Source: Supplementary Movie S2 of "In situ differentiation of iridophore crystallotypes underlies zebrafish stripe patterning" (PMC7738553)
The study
The authors ask how iridophores, the light-reflecting pigment cells of zebrafish skin, come to occupy both the light interstripes, where they are densely packed, and the dark stripes, where they are sparse and star-shaped. They use time-lapse imaging, cell marking and other methods.

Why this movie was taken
It is part of the basic description of iridophore behaviour while the pattern forms, and shows a small region next to an interstripe, cropped from a larger view. The fish carry pnp4a:mem-Cherry, a membrane-targeted red fluorescent protein expressed in iridophores. The display is greyscale and appears inverted, so darker means more mem-Cherry. The packed cells at the bottom fit the dense interstripe; the paler area above fits the prospective stripe. Coloured arrowheads were added by the authors to point out cells of interest. Trunk skin was imaged ex vivo on a spinning disk confocal, by the general methods every 5 min for 15 h, which fits the 181 frames. The fish's exact stage, the dorsal-ventral orientation and the scale are not stated for this movie.

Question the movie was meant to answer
What do labelled cells at the interstripe edge and in the adjacent area do over time, in position, shape, number and brightness?

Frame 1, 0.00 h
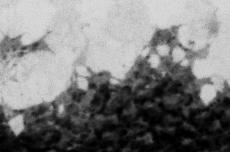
Iridophores are neural crest-derived pigment cells that reflect light from stacked guanine crystals, and pnp4a, which drives mem-Cherry here, encodes an enzyme of the purine metabolism behind those crystals. From other work, iridophores pack into a sheet in the light interstripe and lie sparse and star-shaped in the dark stripes, among melanophores. Sparse cells could arise if interstripe cells loosen and migrate out, or if progenitors differentiate within the stripe. Migration predicts labelled cells leaving the sheet; local differentiation predicts reporter rising in cells already outside it. One movie can favour either only for the cells it follows.

At the start, the interstripe iridophores form a nearly continuous sheet, their strong membrane signal overlapping so that single cells are hard to separate. The margin is ragged: a lobe of weaker-labelled iridophores projects toward the prospective stripe, joined by narrow bridges around rounded unlabelled gaps. Those gaps may hold melanophores or other unlabelled cells, but this marker cannot tell. Beyond the edge, a few labelled cells or groups already stand apart, one with pointed processes and others much fainter. Faint signal could mean low reporter expression, thin membrane or a different focal depth, and a single frame cannot show where these cells came from.

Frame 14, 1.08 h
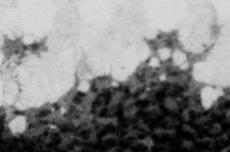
The edge iridophores are remodelling their processes and contacts while their cell bodies largely hold position, so the first hour shows local motility rather than dispersal. On the projecting lobe, the outermost cells lose the thin strand that closed off a gap on one flank by about 0.5 h, and then extend a pointed process from that side into the prospective stripe. Another fine bridge disappears at the smaller projection along the margin, while a small unlabelled gap widens inside the lobe. Turnover of actin-based protrusions and cell contacts probably underlies this, though neighbouring unlabelled cells could also be pushing the membranes apart.

The detached group shortens its long process and ends with several stubby ones, without moving clearly toward or away from the sheet. The fainter cells remain faint. No labelled cell has clearly left the interstripe and none has clearly gained mem-Cherry, so neither migration nor local differentiation is favoured yet.

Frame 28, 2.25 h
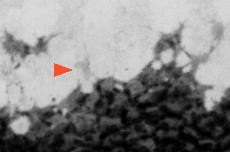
Iridophore contacts along the margin are loosening at a few points. The weakly labelled cell the authors now mark, just beyond the small projection, loses its clearest link to the interstripe. At 1.08 h a thin strand beside a rounded gap still joined it to the sheet; by about 1.7 h the strand has faded and the gap opens toward the prospective stripe, leaving at most faint connections. The cell barely moves and its mem-Cherry does not rise, so this could be an iridophore starting to detach or a weakly expressing cell that differentiated there. Its earlier origin was not recorded.

On the large lobe, the outermost cells withdraw the pointed process they had extended and push out another from the opposite flank. A neighbouring gap becomes angular, bordered by a taut, straight strand, probably membrane under tension. The small gap that had widened inside the lobe shrinks again, so such openings are reversible. The detached group also sends out a long, fine process by 2.1 h, yet stays in place, probably exploring its surroundings.

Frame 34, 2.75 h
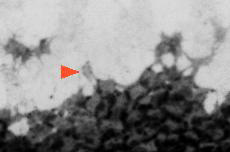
The marked weakly labelled cell compacts and is visibly tied to the interstripe again, so its loss of contact was not a lasting detachment. It shortens its fine process toward the prospective stripe, and from about 2.4 h a slender strand shows on the side facing the small projection. By 2.75 h its body is a compact oval tethered to that corner of the sheet. A cell that draws in its processes but keeps a tether may be shifting its contacts, or may be rounding up before mitosis. The strand could be a new protrusion, a retraction fibre, or a thin membrane bridge that had been too faint to see. The cell's outline is clearer, but compaction concentrates membrane, so this need not mean more mem-Cherry expression.

Other iridophores keep turning over processes without moving far. The outermost cells of the large lobe retract their pointed process, leaving a blunt end with short tips, and the detached group replaces its long process with short spikes. Protrusions probably test contacts repeatedly here, and no cell has yet committed to leaving.

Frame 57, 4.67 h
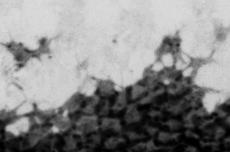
The marked weakly labelled cell divides outside the sheet. It rounds fully by 2.83 to 2.92 h, its membrane gathered into a small, strong outline with one tether to the small projection. At 3.00 h, one frame later, it is two bodies, one toward the prospective stripe and one near the projection, and they sit farther apart by 3.42 h. Rounding, a split within about 5 min and steady separation fit mitosis and cytokinesis, and the authors mark the pair as daughters, although chromosomes are not labelled. In other work, stripe-region iridophores divided about ten times as often as interstripe ones [PMC6161917]. By 4.67 h the outer daughter is a small, pale patch with fine processes, and the inner one is barely distinguishable beside the gap. The parent's membrane, now shared and flattened, could explain the fading, so there is still no sign of rising mem-Cherry. Division adds a cell here but does not reveal the parent's origin.

Farther along the margin, interstripe iridophores extend fine processes from about 3.67 h, and these enclose a new gap by 4.33 h. The detached group looks stronger and regrows long processes without relocating, though sharper focus may contribute.

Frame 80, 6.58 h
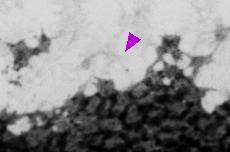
Just outside the sheet, the outer daughter persists and changes shape. Its pale patch becomes more compact by about 5.9 h, then from about 6.2 h it extends a faint, curved process deeper into the prospective stripe, while its body stays in place. Its slightly clearer signal could reflect compaction, focus or more mem-Cherry. From 5.33 h the authors also mark a site farther into the prospective stripe, where labelled membrane is barely above background. Beside it lies a small labelled spot that has been there since the start, moving only with the tissue, and its contrast has begun to rise. It could be part of a resident cell, or a labelled fragment. If signal strengthens here without a cell arriving from the sheet, that would support local differentiation.

Iridophores at the margin mostly simplify their contacts. Those farther along retract the fine processes that had enclosed a gap, and beside the large lobe, a thin strand disappears by about 5.3 h, joining two gaps into one rounded opening. Deeper in the lobe, the small gap that had closed down by 2.75 h opens again and widens. The detached group loses its long process and later extends a short one from another end, again without relocating.

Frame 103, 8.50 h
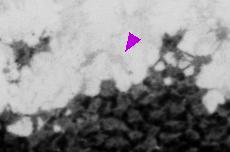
Iridophores at the sheet's edge swap broad contacts for thin tethers while their bodies stay near the interstripe. On the large lobe, the outermost cell narrows by about 7.25 h and then draws into a forked shape with a long process toward the prospective stripe. By 7.83 h its flank neighbour has become star-shaped, joined to the lobe by several thin, straight strands. Their straightness suggests tension, perhaps retraction fibres left as contacts pull apart or new actin-based protrusions. Beyond that flank, a weakly labelled cell already standing alone at the start turns from a diffuse patch into a star with radiating fine processes, without relocating. A sparse, stellate shape can therefore begin to appear without a cell leaving the sheet.

At the small projection, the fine bridge around the rounded gap fades by about 7.5 h, leaving a blunt, compact projection. The inner daughter can no longer be separated from it. The outer one stretches along its curved process, whose far end reaches the newer marked site at about 7 to 8.3 h. A faint band and a thread leading to the small spot are becoming visible there. Part of this early signal may belong to the daughter's process, so differentiation at the site is still not demonstrated.

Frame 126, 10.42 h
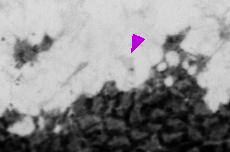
The outer daughter reorganises into a spindle beside the sheet. It withdraws the process that had reached the newer marked site by about 9 h, its outline straightens from about 9.2 h, and by 10.42 h a long, fine process trails from its compact end back toward the interstripe. Its body shifts slightly that way, so this cell is not dispersing deeper into the prospective stripe. Actin and microtubules probably drive the elongation; its mem-Cherry remains weak, and compaction could account for the clearer outline.

At the newer marked site, the faint band persists and strengthens after the daughter has let go, so it is not simply that cell's process. The small spot beside it, present from the start, now has nearly three times its early contrast. No labelled body arrives from the sheet, and a neighbouring unlabelled area stays flat, so early reporter expression in a resident cell is becoming likelier. A local focus change or membrane gathering remains possible.

On the large lobe, the outermost iridophore trades its fork for one pointed process. Several straight tethers to its stellate neighbour give way to broader membrane around small rounded gaps by 9.5 h, so this loosening partly reverses, while the gap deeper in the lobe keeps widening. The detached group shortens its processes but stays put.

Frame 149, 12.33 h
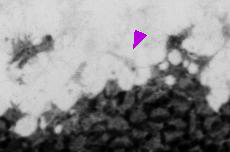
A faint cell is becoming visible at the newer marked site, the best support so far for local differentiation. Its thin process lengthens into the prospective stripe from about 10.75 h. By 12.33 h it is a curved, pale body beside the small spot, with fine threads that seem to reach the large lobe and the sheet. The signal keeps rising although the interstripe sheet does not brighten, and no labelled cell body moved in, so a resident cell may be switching on pnp4a:mem-Cherry. A weakly labelled cell unfolding its processes or moving into focus would look similar, and the threads could be processes from sheet cells.

The outer daughter gives up its spindle shape: its trailing process fades from about 11.67 h, and it spreads into a short, pale patch without clear brightening. Farther along the margin, the strand bridging a large unlabelled gap thins to a trace by about 11.6 h, leaving the iridophore at its end pointed and star-like, though still attached to the sheet at its base. The detached group fans out many fine, filopodia-like processes, most densely by 12.33 h, yet stays put. The large lobe keeps its rounded gaps, so its reconnected membrane has held for about two hours.

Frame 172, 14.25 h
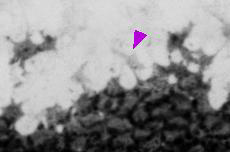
The faint cell at the newer marked site takes on a branched, stellate shape, strengthening the case that a weakly expressing cell there is becoming visible in place. By 13.33 h one thin process points into the prospective stripe and another runs beside a rounded gap to the sheet; by 14.25 h the pale body, broader and clearer than at 12.33 h, bridges two unlabelled spaces at the margin. No labelled body moved out to form it, but its mem-Cherry stays weak, so unfolding or a focus change remains possible, as does a protrusion from the sheet.

The outer daughter briefly elongates again at 12.67 h, then contracts into a small branched patch that moves closer to the sheet and may touch it by 14.25 h. The detached group trades its filopodia-like fan for fewer, broader processes with concave edges between them. On the large lobe, the thin wall of a small flank gap gives way from about 12.8 h, so the gap opens toward the prospective stripe and part of the lobe's membrane is lost, yet the outermost iridophore remains tethered.

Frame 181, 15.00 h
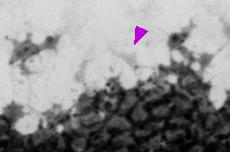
The faint cell at the newer marked site persists to the end as a pale, angular body with a fine curved process into the prospective stripe and thin threads toward the sheet. Its mem-Cherry has levelled off since about 13 h. Over 15 h, a labelled cell became visible beside a spot that was there from the start, without a labelled body arriving. This favours differentiation of a resident cell, though a local focus change or a thin protrusion remains possible.

The outer daughter smooths into a short crescent clear of the sheet, so the contact suggested at 14.25 h was not lasting, but it stays closer to the interstripe than it was at 8 to 10 h. The detached group extends a curved process from one flank but has never relocated. At the small projection, small gaps and strongly labelled spots appear from about 14.3 to 14.5 h, probably membrane blebbing, folding or contact remodelling; early breakdown of an edge cell or ex vivo stress is also possible. The large lobe's outermost iridophore compacts yet stays tethered. No followed cell clearly migrated out of the interstripe, but these few cells cannot exclude migration elsewhere.

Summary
Iridophores at the interstripe edge stay in a contact-rich sheet while individual cells rework processes and tethers, probably through actin turnover. Over 15 h the sheet kept its ragged margin, and its large lobe remained attached. Its outermost cell cycled through blunt, forked and pointed shapes, and a flank neighbour became stellate by 7.83 h before reconnecting by 9.5 h. Farther along the margin a bridging strand was lost by about 11.6 h, leaving a star-like edge cell. The detached group repeatedly grew and withdrew processes, fanning out filopodia-like ones at 12.33 h, but never relocated. Just outside the sheet, a weakly labelled cell rounded up by 2.92 h and divided at 3.00 h. The inner daughter became indistinguishable near the small projection; the outer one stretched into the prospective stripe at 7 to 8 h, became a spindle by 10.42 h, then ended as a short, faint crescent nearer the sheet at 15.00 h. Farther into the prospective stripe, a site with almost no labelled membrane at first, beside a small spot present from the start, gained mem-Cherry gradually from about 7 h. It showed a pale body by 12.33 h, angular and branched by 14.25 h and still present at 15.00 h.

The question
Mostly, for these few cells. In position, no followed cell clearly left the interstripe; edge and detached cells held their places relative to the tissue, and the outer daughter ended nearer the sheet. In shape, they changed continually and reversibly. In number, one weakly labelled cell became two (2.92 to 3.42 h), and one labelled body newly appeared (6.58 to 12.33 h). In mem-Cherry signal, the daughters stayed weak; the newer site rose from near background to a weak plateau by about 13 h, while the sheet did not brighten or sharpen. No labelled body arrived there, and the signal outlasted the withdrawal of the outer daughter's process. These cells therefore favour division and local differentiation over migration. However, a local focus change, a protrusion from the sheet and the small field prevent a general conclusion.

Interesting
First, a weakly labelled cell outside the sheet divided, so proliferation can add cells there. Confidence is high: it rounded, split within about 5 min and its halves separated. In other work stripe-region iridophores divided about ten times as often as interstripe ones [PMC6161917]. What is unknown is the parent's origin, which photoconverting it earlier would reveal.

Second, edge iridophores loosened into a stellate form and then partly reconnected without leaving, and an isolated faint cell beyond the lobe became stellate in place. Star-like shape may therefore reflect local contacts or tension rather than a fixed fate. I am fairly sure of the shape changes, but not of their cause. Other work reports that dense iridophores express Tjp1a and loose ones do not [PMC4446668]. Laser-cutting the straight tethers and watching recoil would test tension; longer tracking would show whether such cells ever leave.

Third, rounded unlabelled gaps on the large lobe lasted for hours, framed by iridophore membrane, while others opened or merged. One gap deep in the lobe nearly closed by 2.75 h, then reopened and grew about threefold between 5 and 12 h, as if something were expanding there or its rim were being pulled apart. They could hold melanophores, xanthophores or other cells that shape the margin, or simply be holes. Confidence about their contents is low. Imaging with markers for these cells, then ablating any occupant, would test whether it maintains the gap.

